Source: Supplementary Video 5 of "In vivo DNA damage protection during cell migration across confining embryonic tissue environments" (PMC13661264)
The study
The authors image neural crest cells in living zebrafish embryos as they migrate between other tissues, and ask how the surrounding tissue affects the cells and their nuclei.

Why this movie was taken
It compares mid-trunk neural crest cells in a control embryo (top; caption says WT, controls in the study were wild-type or heterozygous siblings) and a spadetail (spt) mutant (bottom), in which somite formation is defective. The sox10:mG reporter labels neural crest membranes (magenta) and nuclei (grey/white); injected 10-kDa fluorescent dextran labels extracellular space (also grey). Left: overlay with membranes; right: without membranes (caption says nucleus channel alone, but dextran-like grey signal is also visible). Maximum projections of live confocal stacks; embryos mounted at about 16 hours post fertilization. Anterior left, dorsal up. Printed clock (hh:mm:ss) runs from 00:00:00 to 01:34:48, roughly 2.8 min per frame if evenly spaced. Scale bar 20 µm.

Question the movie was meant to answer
What shapes do neural crest nuclei take as cells go from the premigratory to the migratory region, and does this differ between control and spt embryos?

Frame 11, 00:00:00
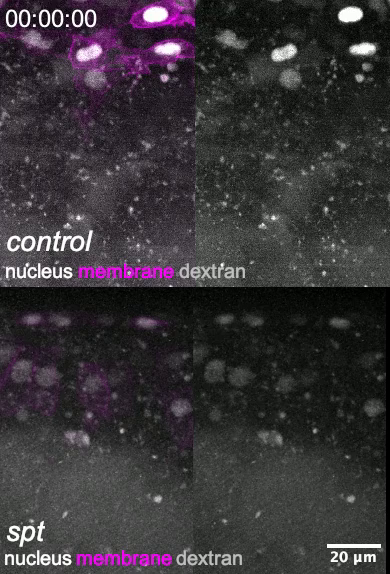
Trunk neural crest cells arise along the dorsal neural tube, and many then migrate ventrally along a medial path between the neural tube and the somites. In a gap this narrow, the nucleus, usually a cell's largest and stiffest organelle, may have to deform for the cell to pass. Loss of spadetail (tbx16) impairs the movement of mesoderm progenitors and leaves the trunk short of somite tissue, so the mutant tests whether that neighbouring tissue shapes the nuclei.

In the control, most labelled cells are still at the dorsal premigratory level, with compact nuclei elongated along the anterior–posterior axis; one is notched, which could reflect indentation or early deformation. Just below it, a fainter, rounder nucleus lies near a thin membrane process reaching ventrally, so entry into the path is probably starting, while the tissue further down holds no clear crest cells.

In spt, flattened nuclei also line the dorsal edge, but several cells already sit deeper, with broad, rounded nuclei and membrane outlines extended dorsoventrally. This fits looser confinement, though a single projection cannot show nuclear thickness. A lobed or paired nuclear signal lies deepest; it could be one deformed nucleus, two overlapping nuclei or a dying cell. The embryos may also differ in migration stage.

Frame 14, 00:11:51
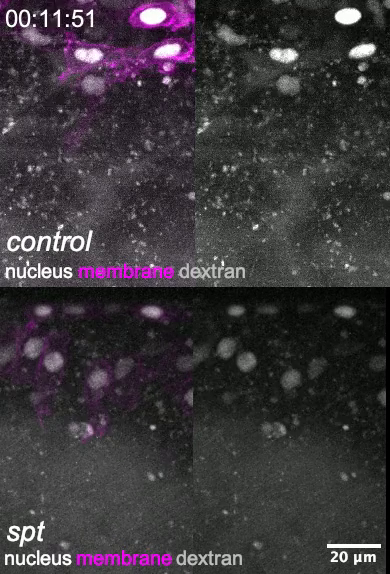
Crest cells in both embryos are sending processes ventrally ahead of their nuclei, which probably find the route and grip before the nucleus follows. In the control, the fainter cell's process now reaches further down, while its nucleus has sunk only about 2 µm and remains rounded. The premigratory cell above has extended a pointed process, but its nuclear notch smoothed out and then returned as two lobes. That favours changing indentation over a fixed shape, although nuclear rotation could look similar.

In spt, the middle cell's process has reached the deepest lobed body, and membrane now curves along that body's side. Its now granular, hollow look makes a dying cell or debris more likely; neural crest cells can engulf debris in other work, but uptake is not shown here. The middle nucleus has become rounder and has descended only slightly once whole-embryo drift is discounted. The two anterior nuclei stay rounded to oval, yet one shifts dorsally, about 4–6 µm relative to its surroundings, and its neighbour slightly, while a thin process beneath them grows ventrally. Front and nucleus can thus move in opposite directions before entry, and no squeezing is evident here.

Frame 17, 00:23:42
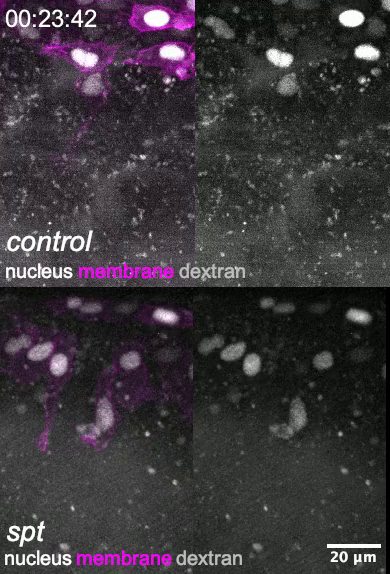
In spt, the middle cell has moved its nucleus down the path its process had already laid out. The nucleus barely moves at first, then covers most of its roughly 12 µm descent in the last four minutes, lengthening dorsoventrally from near-round to about 7 by 12 µm as membrane trails behind it. Such a surge suggests actomyosin pulling from the front or pushing from the rear, though neither is visible here. The earlier link between rounded spt nuclei and looser confinement needs tempering: nuclei can elongate in this mutant too, through traction or remaining barriers. The cell's leading membrane now cups the underside of the lobed body, strengthening the case for contact with debris, but not proving uptake.

The anterior spt cell extends a thin process ending in a bright foot while its nucleus stays high. In the control, the fainter nucleus has not descended despite its long process, but looks more angular; above it, the notched nucleus smooths, tilts and indents again, consistent with changing local forces.

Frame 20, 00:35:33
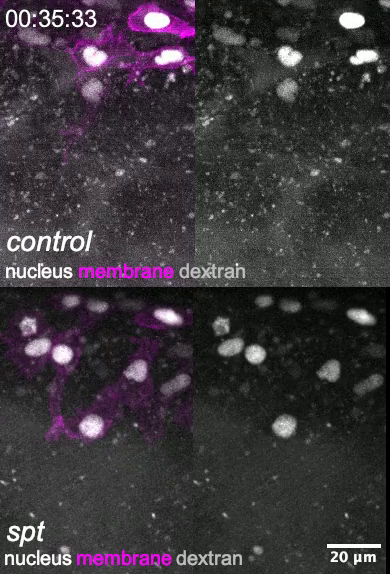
In spt, the leading cell's nucleus completes its surge into the lower path, sinking another 4–5 µm and moving anteriorly in the first four minutes, then holding its depth. It recovers from its stretch as it arrives, going from about 7 by 12 µm to a near-round 8–9 µm within twelve minutes. This recovery suggests that traction eased or the space widened, although rounding before mitosis could look similar. The lobed body lies against the nucleus, fades and is no longer distinct; engulfment, clearance or overlap could each explain that. The cell's process now meets the anterior cell's foot.

The follower's nucleus narrows into a wedge, then broadens into an angular shape as it sinks about 4 µm, so mutant nuclei still deform transiently as they enter. The most anterior nucleus moves about 5 µm dorsally and becomes crenated with a dark centre, possibly entering mitosis or dying.

In the control, the lower nucleus sinks only about 2 µm behind its long process. The notched nucleus above indents into a heart shape, and its posterior neighbour becomes constricted too, so strong nuclear deformation begins even at the premigratory level.

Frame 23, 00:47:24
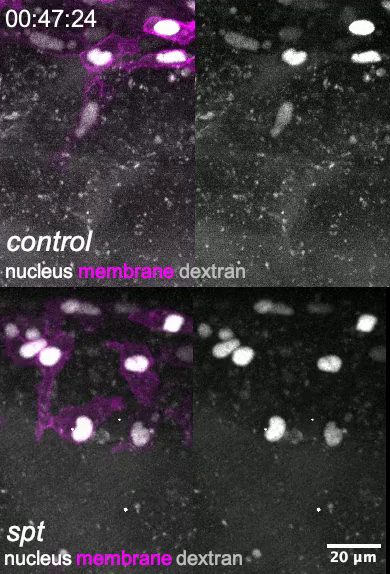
The control cell now squeezes its nucleus into the medial path, the clearest deformation so far in this embryo. The nucleus goes from round to teardrop, then to a funnel with a broad dorsal edge and narrow ventral stem, and ends as a rod about 5 by 14 µm, some 10 µm deeper. Most of that descent comes in the last eight minutes. The funnel suggests that its front entered a tight gap under traction while its rear was held at the entrance.

In spt, a fainter posterior nucleus stretches just as far, to an oblique rod about 5 by 15 µm at 00:39, and descends faster, about 15 µm in eight minutes while also moving anteriorly. It then slows and broadens into a notched oval, so the extreme stretch is brief. Mutant nuclei can therefore deform as strongly in transit. The follower's nucleus instead rounds, then flattens anteroposteriorly to about 6 by 9 µm without descending, despite its cell's broad ventral protrusion.

The crenated anterior nucleus forms a bar, then separates into two rounded bodies, so it was dividing, not dying. The granular body reappears beside the leading nucleus, now on its posterior side rather than its anterior one. Overlap while the nucleus slid past is the likelier reason for its disappearance, which argues against completed clearance.

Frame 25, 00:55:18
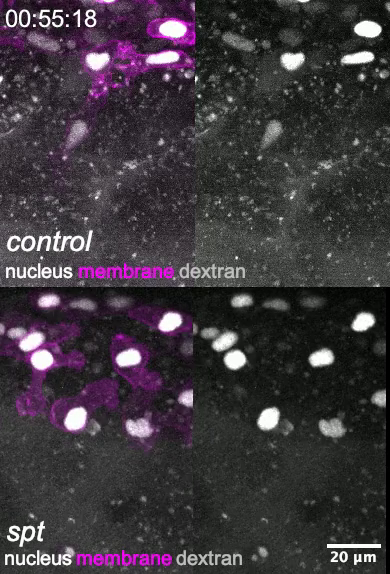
The control cell keeps its nucleus stretched along the path while advancing about 6 µm, somewhat more slowly than in the previous eight minutes. The rod shortens into a spindle, then a teardrop with its narrow end leading, suggesting that the nucleus is still being squeezed or pulled beyond the entrance. Behind it, the notched nucleus becomes heart-shaped again as bright, branched membrane spreads below it, but does not clearly enter.

In spt, nuclei already in the path do not descend further once shared drift is discounted. The leader's stays oval; the fainter posterior one broadens and becomes lobed, so lost elongation need not mean a smooth, relaxed nucleus. Local indentation or overlap could explain the lobes.

The anterior spt cell's foot spreads away from the leader, then its process shortens and thickens while a new posterior protrusion forms. This resembles contact inhibition of locomotion, known in neural crest, although ordinary protrusion turnover is possible. Its nucleus rounds and sinks about 3 µm relative to its neighbours.

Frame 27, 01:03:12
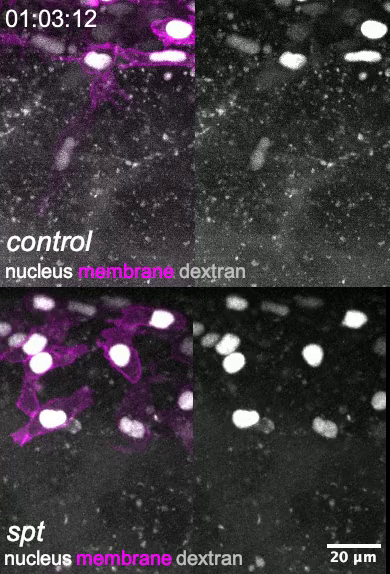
The control cell keeps advancing its squeezed nucleus, moving it about 8 µm ventrally and anteriorly along the path. As its process lengthens well ahead, the nucleus reverts from a teardrop to a slim rod about 5 by 14 µm, as stretched as when it entered, so the teardrop was not the start of lasting recovery. Traction within a still-narrow path would explain this. Above, the notched nucleus smooths into a flattened oval without entering, though its cell keeps a branched process below.

In spt, the leader turns anteriorly. It extends a pointed protrusion toward and past the anterior cell's process, and its nucleus shifts about 6 µm after drift is discounted, stretching along this new axis with a slight waist. Nuclear shape thus seems to follow the direction of travel in the mutant too. Renewed contact weakens the contact-inhibition reading. The granular body travels much of the way with the leader, suggesting adhesion or uptake rather than chance overlap.

The follower stays put with a rounded nucleus, narrowing its ventral protrusion while extending dorsally toward a neighbour. The posterior nucleus keeps its cleft.

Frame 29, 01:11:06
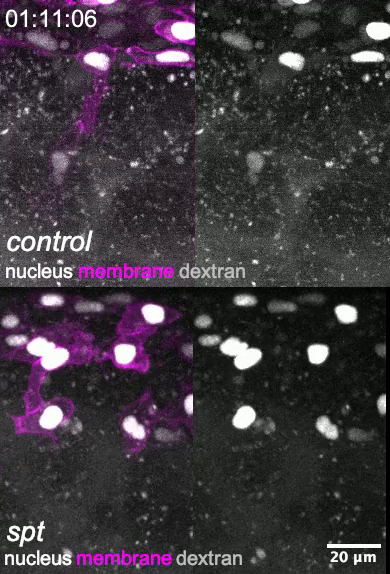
The control leader slows as its nucleus is reshaped again inside the path. The nucleus sinks only about 4 µm, going from a slim rod to an angular body, then to a rounded rear with a narrow ventral tip. This repeats the entry funnel much deeper, suggesting a second local constriction or pulling on the front alone. Above, the notched-nucleus cell replaces its branched membrane with one slender process along the leader's route. Its nucleus stays at the entrance, so the process again precedes the nucleus.

In spt, the leader's waisted nucleus shortens into a smooth, tilted oval as its dorsoposterior protrusion retracts and its front broadens. The anterior stretch was therefore brief, probably relaxing as tension fell. The posterior cell extends membrane ventrally while its cleft nucleus narrows and steepens with little descent, so mutant nuclei still deform deep in the path. The dorsal neighbour moves anteriorly against the follower, its nucleus briefly notching, then smoothing; contact or its own contractility could cause this without somite confinement.

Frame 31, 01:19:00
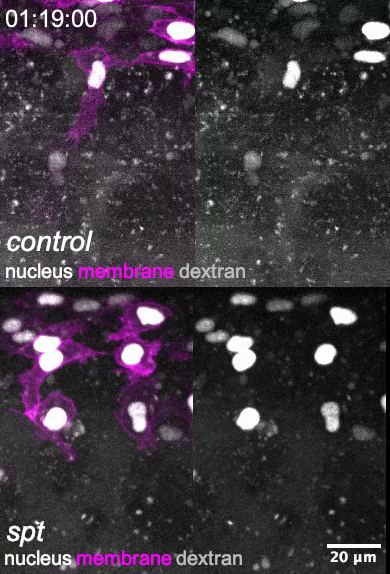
The notched control cell finally moves its nucleus into the medial path, following the process it had already laid along the leader's route. The nucleus first bends into a wedge with little descent, then sinks about 4 µm in the last four minutes, ending as an upright oval of roughly 6 by 10 µm. Its long axis thus turns from anteroposterior to dorsoventral as it enters. Membrane still spreads at the entrance behind it, so traction on the nucleus is likely, though rear contraction could contribute. The deeper leader nucleus stalls, keeping a rounded rear and small ventral lobe, consistent with persistent local constriction.

In spt, the leader's nucleus rounds while its anterior protrusion shrinks and a new one extends ventrally and posteriorly, so the cell repolarizes without yet advancing its nucleus. The granular body stays alongside. The posterior signal turns upright, moves dorsally about 3–4 µm and becomes a dumbbell with unequally bright halves. Overlapping nuclei are therefore a serious alternative to one deeply indented nucleus.

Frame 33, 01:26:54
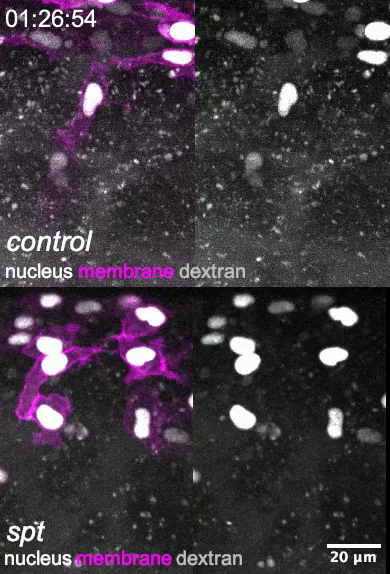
The second control cell now carries its nucleus down the path quickly: about 6 µm in the first four minutes, then about 3 µm. The nucleus lengthens dorsoventrally to roughly 7 by 12 µm and tapers ventrally. The spread membrane at the entrance narrows into a trailing tail while the front gains little ground, so the nucleus catches up with its process; rear contraction may therefore assist traction. The deeper leader nucleus remains lobed and stalled just below.

In spt, the follower's round nucleus stretches anteroposteriorly and becomes bean-shaped as its cell extends posteriorly, so nuclear elongation here is not tied to ventral entry. The leader withdraws its ventroposterior protrusion. Its nucleus notches, then becomes a tilted oval and shifts about 2–3 µm anteriorly relative to its surroundings, leaving the granular body behind, apparently outside its membrane. This weakens the uptake reading. The posterior dumbbell broadens, then narrows into an evenly bright, slightly waisted rod, favouring one deforming nucleus over two overlapping ones.

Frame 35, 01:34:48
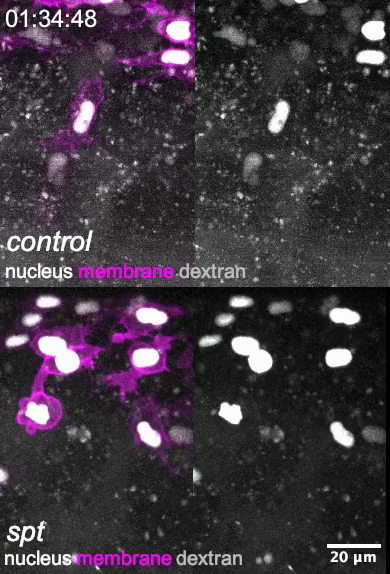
The second control cell now draws its whole body into the medial path. Its nucleus descends about 2 µm, then 5–6 µm in the last four minutes, as an even rod about 6 by 13 µm, its longest shape so far. The rear leaves the entrance while the front spreads sideways just above the leader, so rear contraction probably helps and the leader may block progress. The leader's two-lobed nucleus smooths into a curved, longer shape without advancing.

In spt, the leader first narrows, then rounds up and blebs while its nucleus becomes crenated. The anterior cell's crenated nucleus preceded division, and in wild-type zebrafish most trunk crest leaders divide during migration (PMC9129880), so mitotic entry is likely, but the movie ends before this can be distinguished from apoptosis. The granular body remains outside, further weakening uptake. The posterior cell advances its waisted, rod-like nucleus about 4 µm ventrally, mostly early, behind a thin process. The follower's nucleus loses its bean-like indentation but stays anteroposteriorly elongated, about 7 by 10 µm, as its cell swaps posterior protrusions for an anteroventral one.

Control nuclei in the path thus end as a rod and a curved, lobed body. In spt, the posterior nucleus is nearly as elongated as the control rod, so orientation and persistence differ more than peak stretch. One embryo each cannot establish the difference.

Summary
Trunk neural crest cells enter the medial path process first, and the nucleus follows in bursts. In the control, the first cell's process reaches ventrally from the start, but its nucleus stays near the entrance until about 00:36. By 00:47 that nucleus has passed through a funnel shape into a rod about 5 by 14 µm. It becomes a teardrop, then a rod again at 01:03, and stalls from about 01:11 with a rounded rear and a ventral lobe. The notched premigratory cell above follows the same route: its nucleus enters at 01:19 and is a dorsoventral rod about 6 by 13 µm by 01:34. This fits traction, perhaps with rear contraction, drawing a deformable nucleus through a narrow space, though neither force is visible.

In spt, several cells already lie deeper at the start. The middle cell's nucleus stretches during descent at 00:23 and is near-round by 00:35, then turns anteriorly around 01:03. A posterior nucleus stretches to about 5 by 15 µm at 00:39, descends by 00:47 and afterwards stays lobed or waisted. An anterior cell divides between 00:39 and 00:43, and the leader rounds and blebs at the end.

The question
Partly. Control nuclei go from anteroposteriorly elongated or notched shapes at the premigratory level (00:00, 00:35) to dorsoventral rods, teardrops and lobed forms in the path (00:47–01:34). The first cell's nucleus is the exception, being round before entry. Peak elongation does not separate the embryos: length is about three times width in both the first control nucleus and the spt posterior one. What differs is persistence and orientation. The first control nucleus stays at least twice as long as wide from 00:47 to 01:03. The spt leader's is near-round by 00:35, the posterior one's extreme stretch lasts minutes, and mutant long axes are often oblique or anteroposterior. The posterior nucleus is a counterexample, remaining about twice as long as wide late on. This suggests that somite tissue helps sustain and orient deformation. The study's laser-ablation movie points the same way: 43% of nuclear outlines below the premigratory level in the unablated region exceed a length-to-width ratio of 1.8, against 6% in the ablated region, although these are repeated views of a few nuclei. Here it is not conclusive: only two control nuclei enter, there is one embryo each, the stages may differ, projections hide nuclear thickness, and somite spacing is not measured.

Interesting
Nuclei notch before entering the path. The control premigratory nucleus repeatedly indents and smooths (00:00–01:11), and its neighbour is constricted at 00:35. Local contractility or contacts may deform nuclei without the medial gap. I am confident of the changing outline, less so of indentation over rotation. Three-dimensional imaging with a myosin reporter, then local myosin inhibition, would test this.

The second control cell follows the leader's route, then spreads just above the stalled leader (01:34). The leader may open or mark the path, yet also block it. The shared route is fairly clear; influence is a guess here. In other zebrafish embryos, ablating a trunk leader lets the follower advance to its position but no further (PMC4893160). Repeating that while measuring the follower's nucleus would show whether a leader also eases deformation.

The spt leader rounds and blebs with a crenated nucleus (01:34). The earlier anterior division favours mitosis, and most wild-type leaders divide during migration (PMC9129880), so looser tissue need not be the cause. Apoptosis remains possible. Longer imaging with chromatin and caspase reporters would settle its fate; comparing how far cells round at mitosis in each genotype would test any link to confinement.

